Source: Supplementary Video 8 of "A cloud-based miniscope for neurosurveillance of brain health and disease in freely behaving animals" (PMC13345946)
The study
The authors built a head-mounted miniscope that images neuronal activity, blood flow, blood volume and oxygenation in the cortex of freely behaving mice for 24 h or longer, and used it in healthy mice and in seizure and brain tumour models.

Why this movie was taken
It belongs to the healthy-mouse experiments during natural behaviour. Five panels show five C57BL/6J mice (M1–M5), each through a 3-mm cranial window over the right motor and somatosensory cortex. Neuronal activity (NeuACT) comes from virally delivered GCaMP6s calcium fluorescence, corrected for haemoglobin absorption; cerebral blood flow (CBF) comes from laser speckle contrast. These are processed maps, not raw images: blue, only NeuACT in the top 50%; red, only CBF in the top 50%; yellow, both. Surface vessels were excluded from the analysis and appear black; other black areas inside the window are presumably in neither group. One map per 15 min for 24 h, with the time window printed under each panel. Scale bar 500 µm.

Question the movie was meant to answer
Where do the areas of highest neuronal activity and highest blood flow lie relative to each other, and does this change over a day?

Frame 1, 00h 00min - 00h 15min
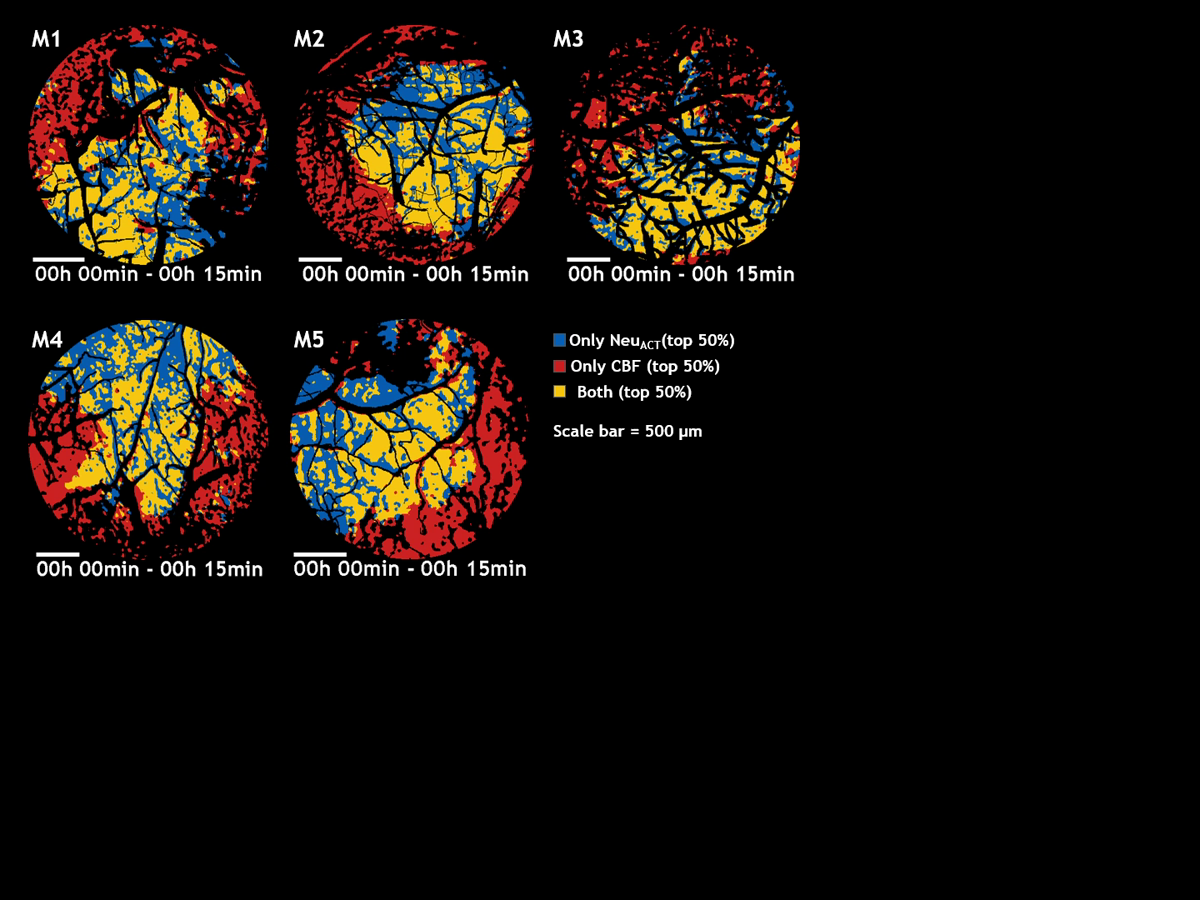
In each mouse, the window exposes motor and somatosensory cortex, where neurons, astrocytes and vessels work as one unit. Firing neurons take in calcium, which GCaMP6s reports as NeuACT. From other work, active neurons and astrocytes release signals such as nitric oxide, potassium and prostaglandins that relax arteriolar smooth muscle and capillary pericytes, raising local flow within seconds. With the pial vessels excluded, CBF here mostly reflects the small vessels of the tissue bed. Averaging over 15 min hides individual responses, so the maps test whether sustained activity and perfusion share territory, and whether that layout holds through a day of sleep, wake and movement.

At the start, the two only partly coincide. The most active neurons occupy one large, nearly continuous territory in each animal, and within it well-perfused patches interlock with patches of lower-ranked flow. High flow without high activity lies mainly outside, along the window's flanks in M1, M2, M4 and M5. Resting flow probably follows capillary density and arteriolar supply as well as current firing. The active territory may also partly trace where the virus expressed GCaMP6s, and uneven optics near the window edge could bias either ranking. Because the maps show rank, they reveal nothing about absolute activity or flow.

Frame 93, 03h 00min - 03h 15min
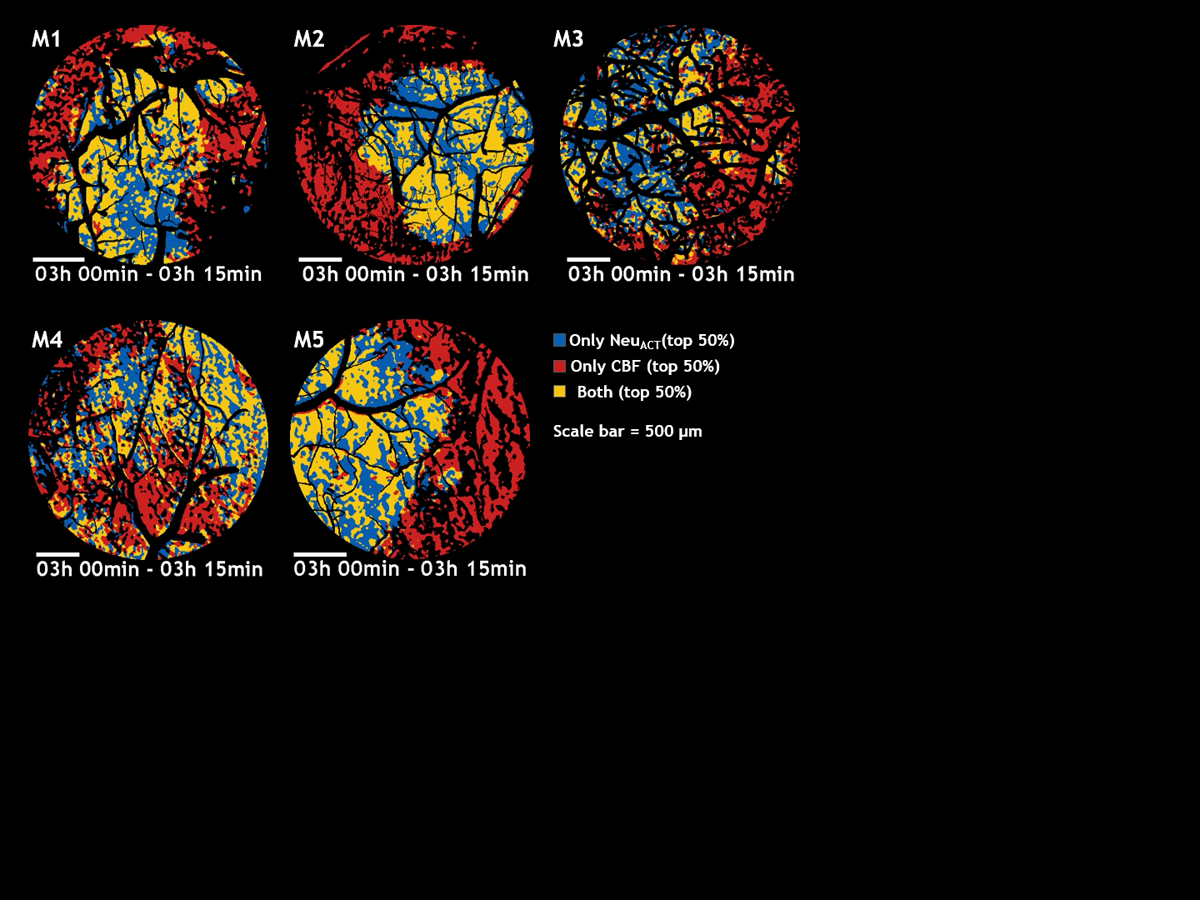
Over three hours the most active neurons keep a stable core in some mice and shift territory in others. In M1 and M5 the core persists while its borders move. M2's territory breaks into fine patches mixed with flow-only tissue for about two hours, then becomes compact again in nearly its original place. The paper's recording of the same mouse (Supplementary Video 7) scores it as running or intermediate when the core is compact, and minimally mobile through most of the broken period. M4 changes most: its active territory moves to one half of the window, returns to the middle, and now lies largely along the opposite flank, leaving flow-only patches through much of the centre. M3's active area breaks up, then from 02h 00min twice gathers into a compact lower territory with about 80% of it also high in flow, and now lies on the other side of the window with much less overlap.

Viral expression cannot relocate this fast, so it cannot alone explain the layouts in M3 and M4. In M2, movement probably drives the core: from other work, locomotion raises neuronal calcium in somatosensory cortex (PMC10278990). Fragmentation then fits a quieter cortex in which small differences set rank. Flow does not simply follow: large flow-only areas persist, consistent with perfusion set partly by vascular supply.

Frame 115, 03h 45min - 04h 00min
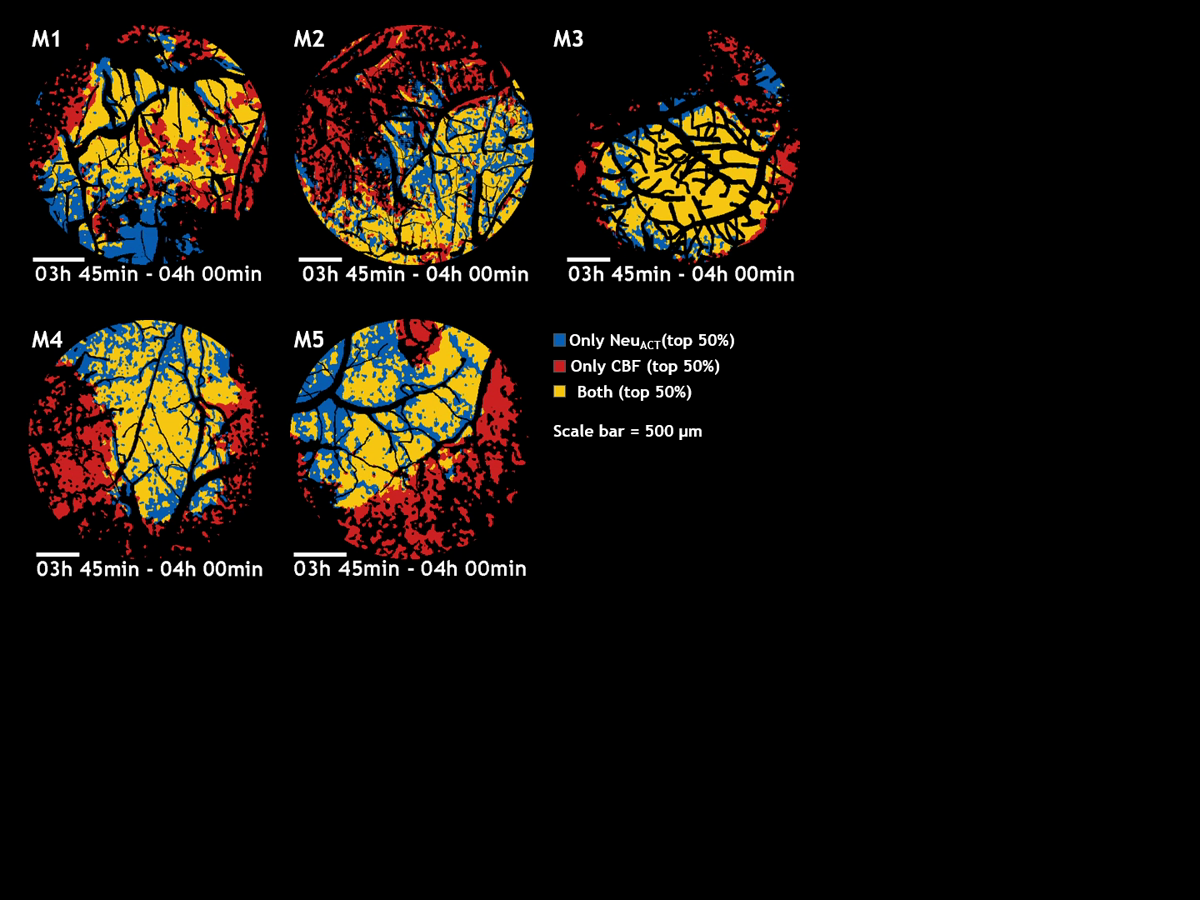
Highly active neurons and well-perfused tissue converge in M3 and M4, though not steadily. M3's scattered active patches gather mid-window, scatter again, then form one compact territory almost entirely shared with high flow, leaving much of the remaining tissue in neither top half. M4's active territory likewise regroups centrally, breaks up and regroups, so the earlier move to its flank was a passing layout rather than a lasting relocation.

Such returns within 15–30 min suit switching between behavioural or arousal states, which could drive neurons and, through neurovascular coupling or neuromodulators acting on vessels, local flow together. Behaviour is not shown for these two mice, so this remains a guess, and an illumination change could bias both rankings the same way.

M2 goes the other way: its increasingly shared core holds until the last window, then becomes finely mixed and spreads along one border. The recording of the same mouse scores it as running or intermediate while the core holds and minimally mobile in that last window, again tying the core to movement. M5's territory reaches across the window while withdrawing from its former lower part. M1 retains an active area without top-ranked flow, so convergence is not general.

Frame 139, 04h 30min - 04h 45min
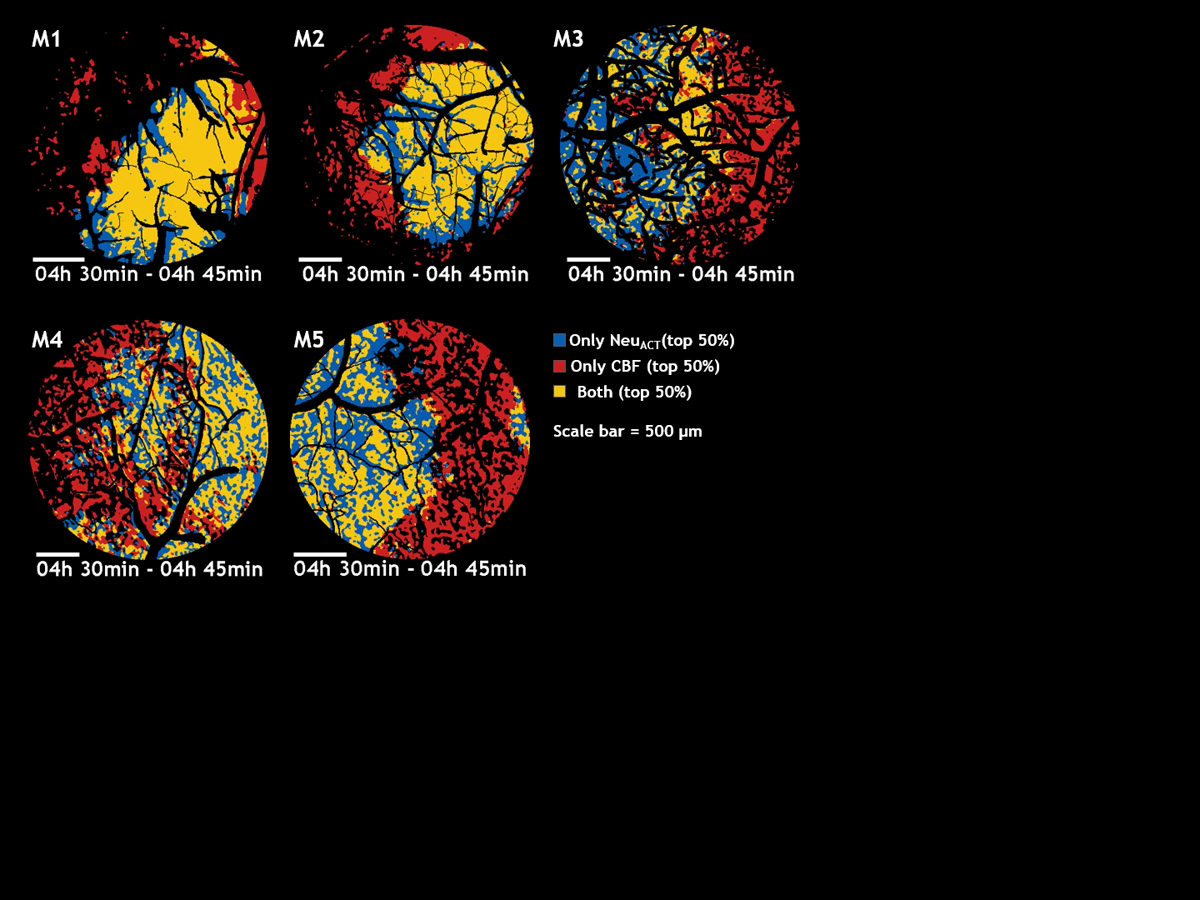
Activity and flow draw together in M1 and M2 just as they separate in M3 and M4. M1's active tissue that lacked top-ranked flow joins a growing shared territory, which becomes almost solid by the last window while the opposite flank drops out of both top halves. M2 stays finely mixed for two windows, then condenses into a shared core. M3's shared territory lasts one more window before breaking up, leaving high activity on one side and flow-only tissue on the other. M4's central territory holds until the last step, then spreads toward its earlier flank. M5's active tissue retakes its lower part and then stays put, facing a flow-only half.

Coupling between the two rankings is therefore changeable within one cortex, and the mice are out of step, which suits individual arousal or behaviour better than a common daily rhythm. M2 supports this directly: the recording of the same mouse scores it as mainly minimally mobile while mixed and intermediate when the core returns. The excluded vessels are the same in each map and merely become hard to see where the surrounding tissue ranks low for both signals, so they give no sign of a focus change.

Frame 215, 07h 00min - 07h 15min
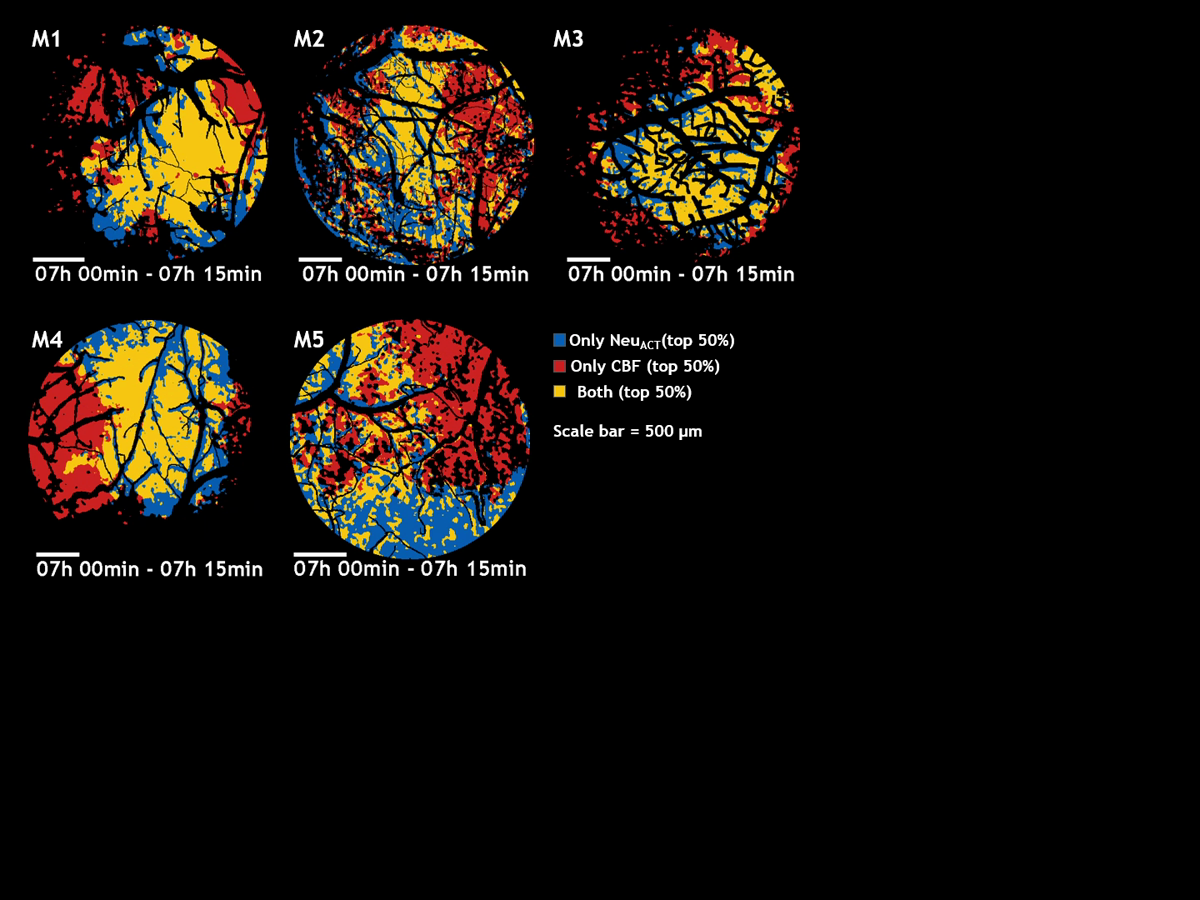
Cortical activity and flow keep returning to a few layouts in each mouse, instead of drifting to new ones. M2 loses its compact shared territory to a fine mixture for about 45 min, regains it almost unchanged for about an hour, then breaks up, regains it for one window and fragments again. M4's active territory moves between the window's centre and one flank, finally settling centrally with high flow. M3's convergence builds, breaks up and re-forms. M1's activity and flow pull apart before rejoining in nearly the original territory.

M5 shows that its earlier stable core was temporary: its active tissue shifts centrally, then downward, returns to the centre and moves down again, leaving flow-only tissue above.

Such returns suggest the circuits alternate between recurring states, with vessels partly following. In M2 these states match behaviour: the recording of the same mouse scores it as mostly minimally mobile when mixed, and as intermediate or running when the core is compact, although the core can outlast a movement bout by one window. Intact circuits and fixed vascular supply would explain this reversibility. For the other mice, rest and active behaviour are a guess by analogy. The mice remain out of step, arguing against a common clock.

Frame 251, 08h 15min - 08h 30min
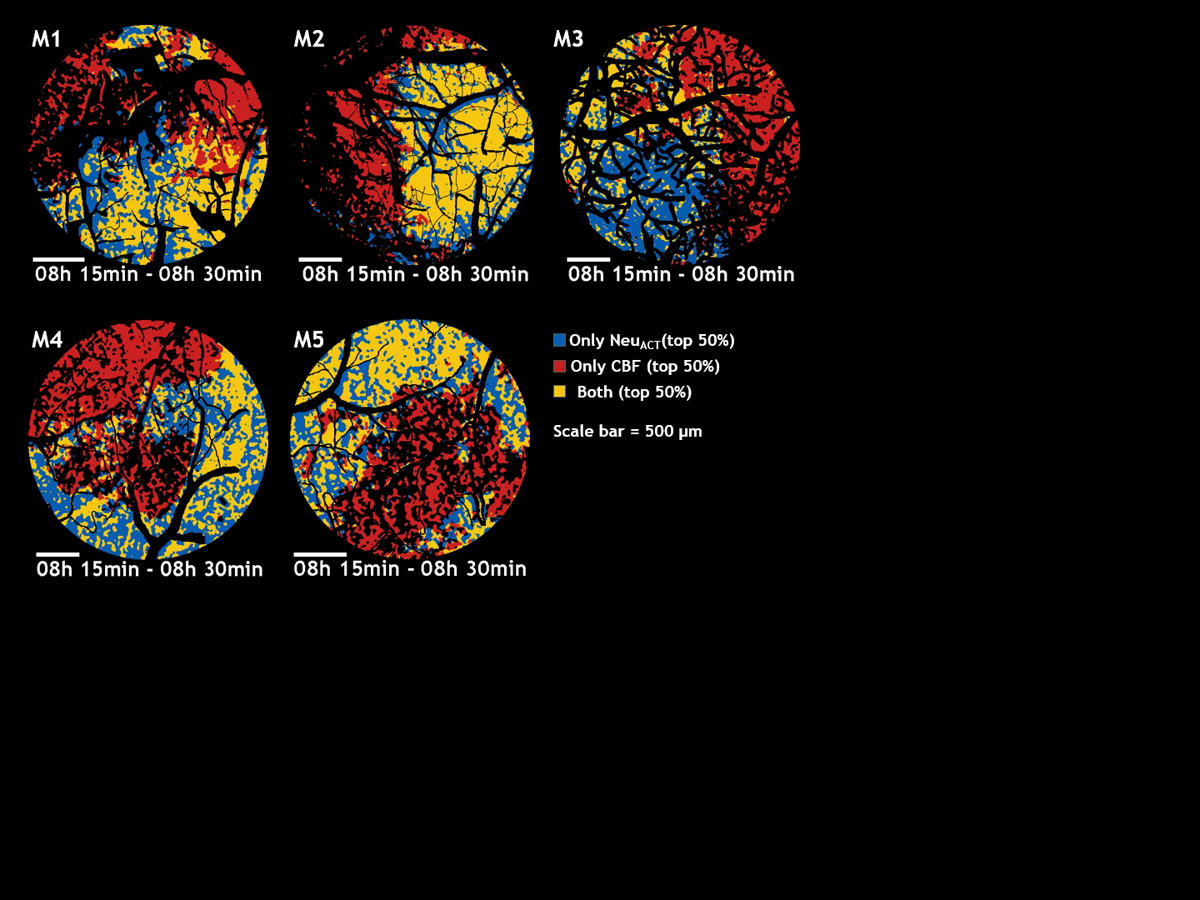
The cortex holds one activity-flow pattern for over an hour, then reorganises within a single 15-min window. M2's fine mixture gives way to a shared territory that persists for five windows, longer than before, facing flow-only tissue. The recording of the same mouse scores intermediate or running behaviour in four of those five windows. M1 keeps its shared core for most of the interval, then loses highly active tissue from its upper part, where flow-only tissue spreads. M3's shared territory moves to one flank, jumps to the opposite side and ends with much activity-only tissue. M5's active territory climbs through the centre to the top, leaving mostly flow-only tissue below.

M4 separates more gradually: activity-only tissue grows toward one flank while flow-only tissue expands opposite, before its active territory becomes a rim along the lower and outer edges. This layout weakens my suggestion that each cortex revisits only a few patterns. Sustained movement probably holds M2's pattern, and the same may be true of behaviour or arousal in the other mice, where it is not shown. Flow follows only in part: M4's flow-only flank grows just as top-ranked activity leaves it for the other side.

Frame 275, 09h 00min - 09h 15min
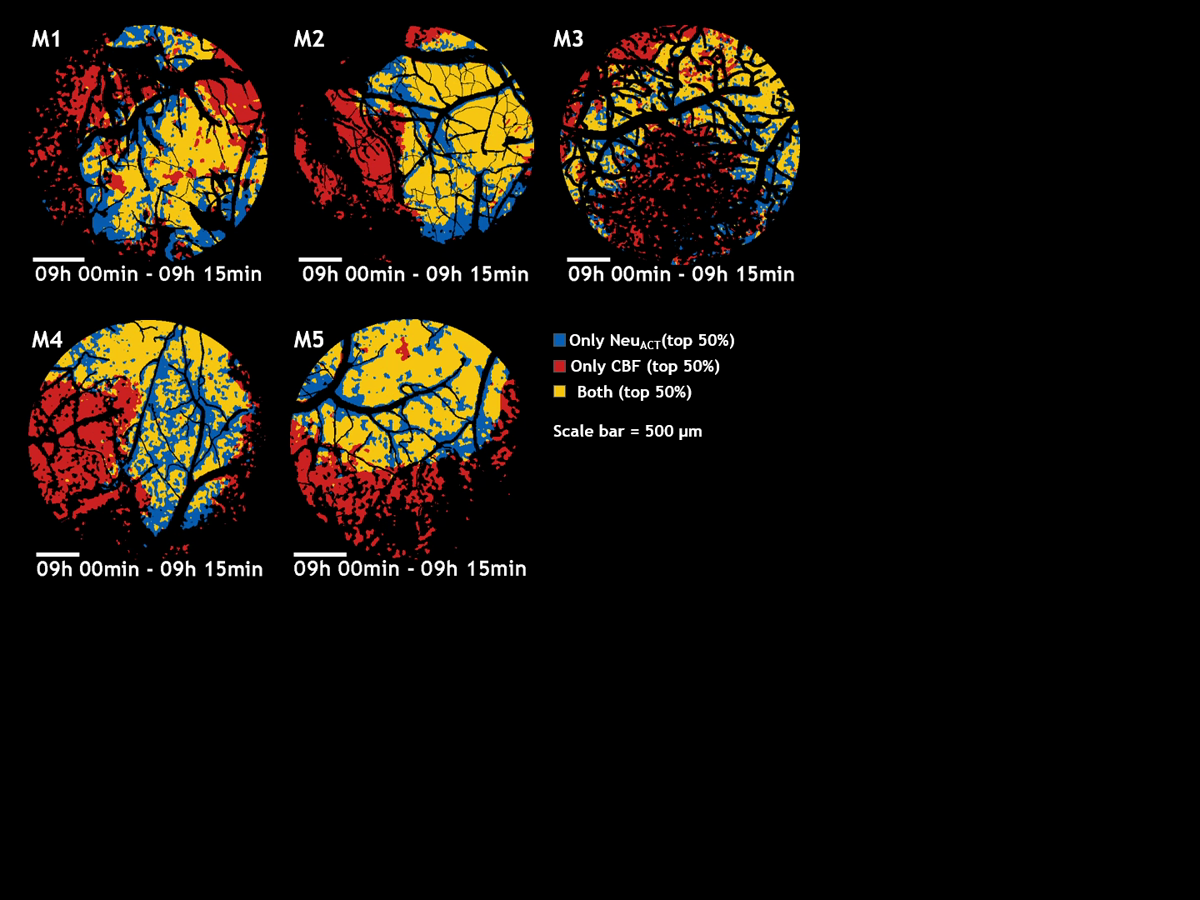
Activity and flow converge in all five mice by the end of this interval, by different routes. M2's shared core dissolves for one window, with activity-only tissue along the opposite edge and flow-only tissue where the core was, then returns almost unchanged. The recording of the same mouse scores it as minimally mobile in that one window and active again when the core returns, while the broad flow layout persists; movement therefore probably brings the core's neurons, more than its perfusion, into the top half. M1's active tissue retreats to the rim, breaks up, then re-forms centrally with high flow. M3's shared territory fills one flank before spreading across the upper half.

M4 and M5 show activity entering tissue already rich in flow: M4's upper area changes from flow-only to shared in one step, and M5's top patch does the same in the last. Vascular supply or neuromodulation probably keeps these beds well perfused while arousal or behaviour redistributes firing. Because half the analysed tissue ranks high for each signal, greater overlap also enlarges the area in neither half, so that does not mean silencing. The convergence suggests the mice are less out of step here, though behaviour is known only for M2.

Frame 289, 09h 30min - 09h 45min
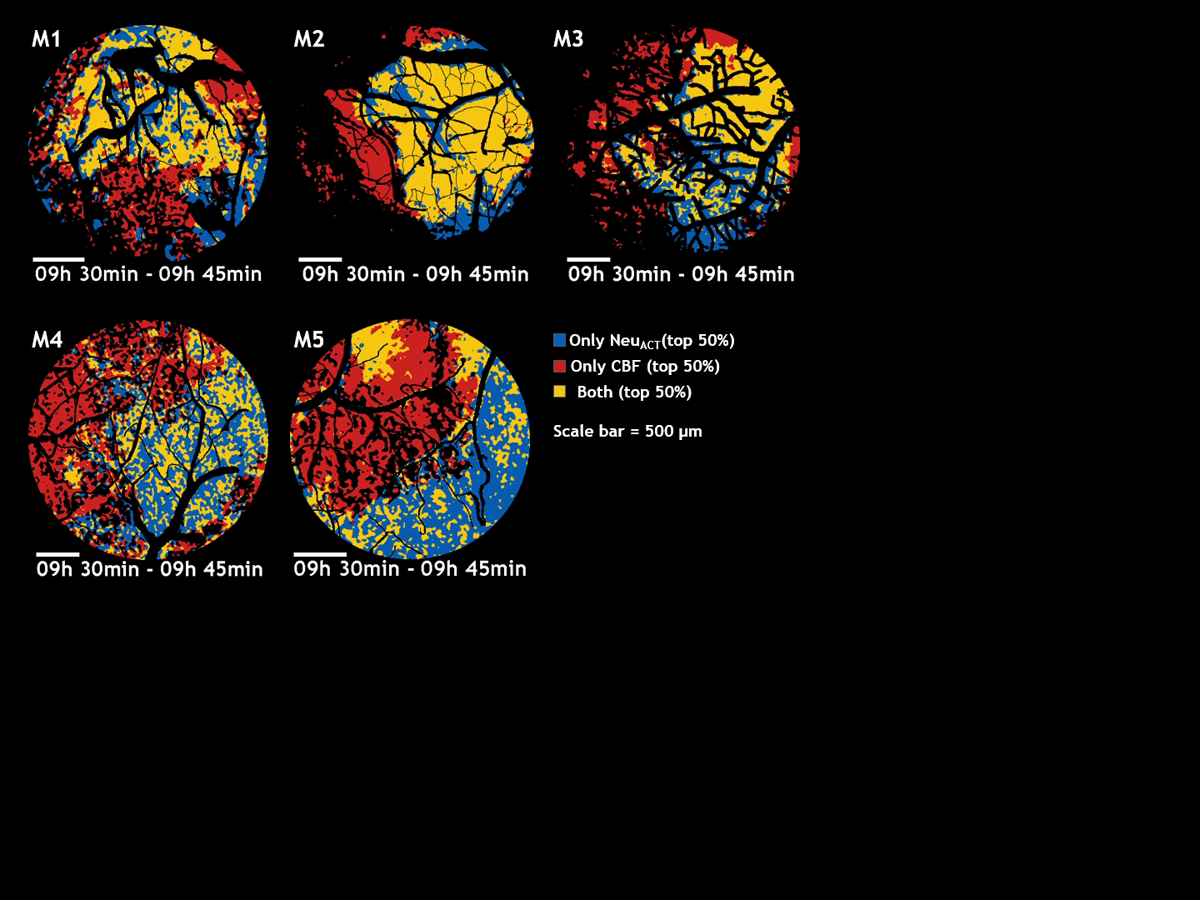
Firing redistributes faster than perfusion in M5, so the overlap seen at the end of the last interval was brief there. The upper tissue first loses top-ranked activity in one patch as an activity-only area appears at the lower outer edge. One window later, activity fills the lower and outer cortex, while the upper tissue mostly stays in the top half for flow. Over these two steps the activity layout largely reverses but the flow layout stays much the same. This supports a perfusion layout set partly by vascular supply, with flow only loosely tracking sustained firing.

M4 also separates: its upper shared territory breaks up in one step, and activity settles centrally and along one flank. M1's activity moves to the rim around a flow-only centre, then partly rejoins high flow in its upper half. M2's shared core holds, with the recording of the same mouse scoring it as mostly running, and M3's condenses onto one flank.

This weakens my suggestion that the mice were coming into step; individual changes in behaviour or arousal are more likely. Only M2's behaviour is known, so what moved M5's firing remains open.

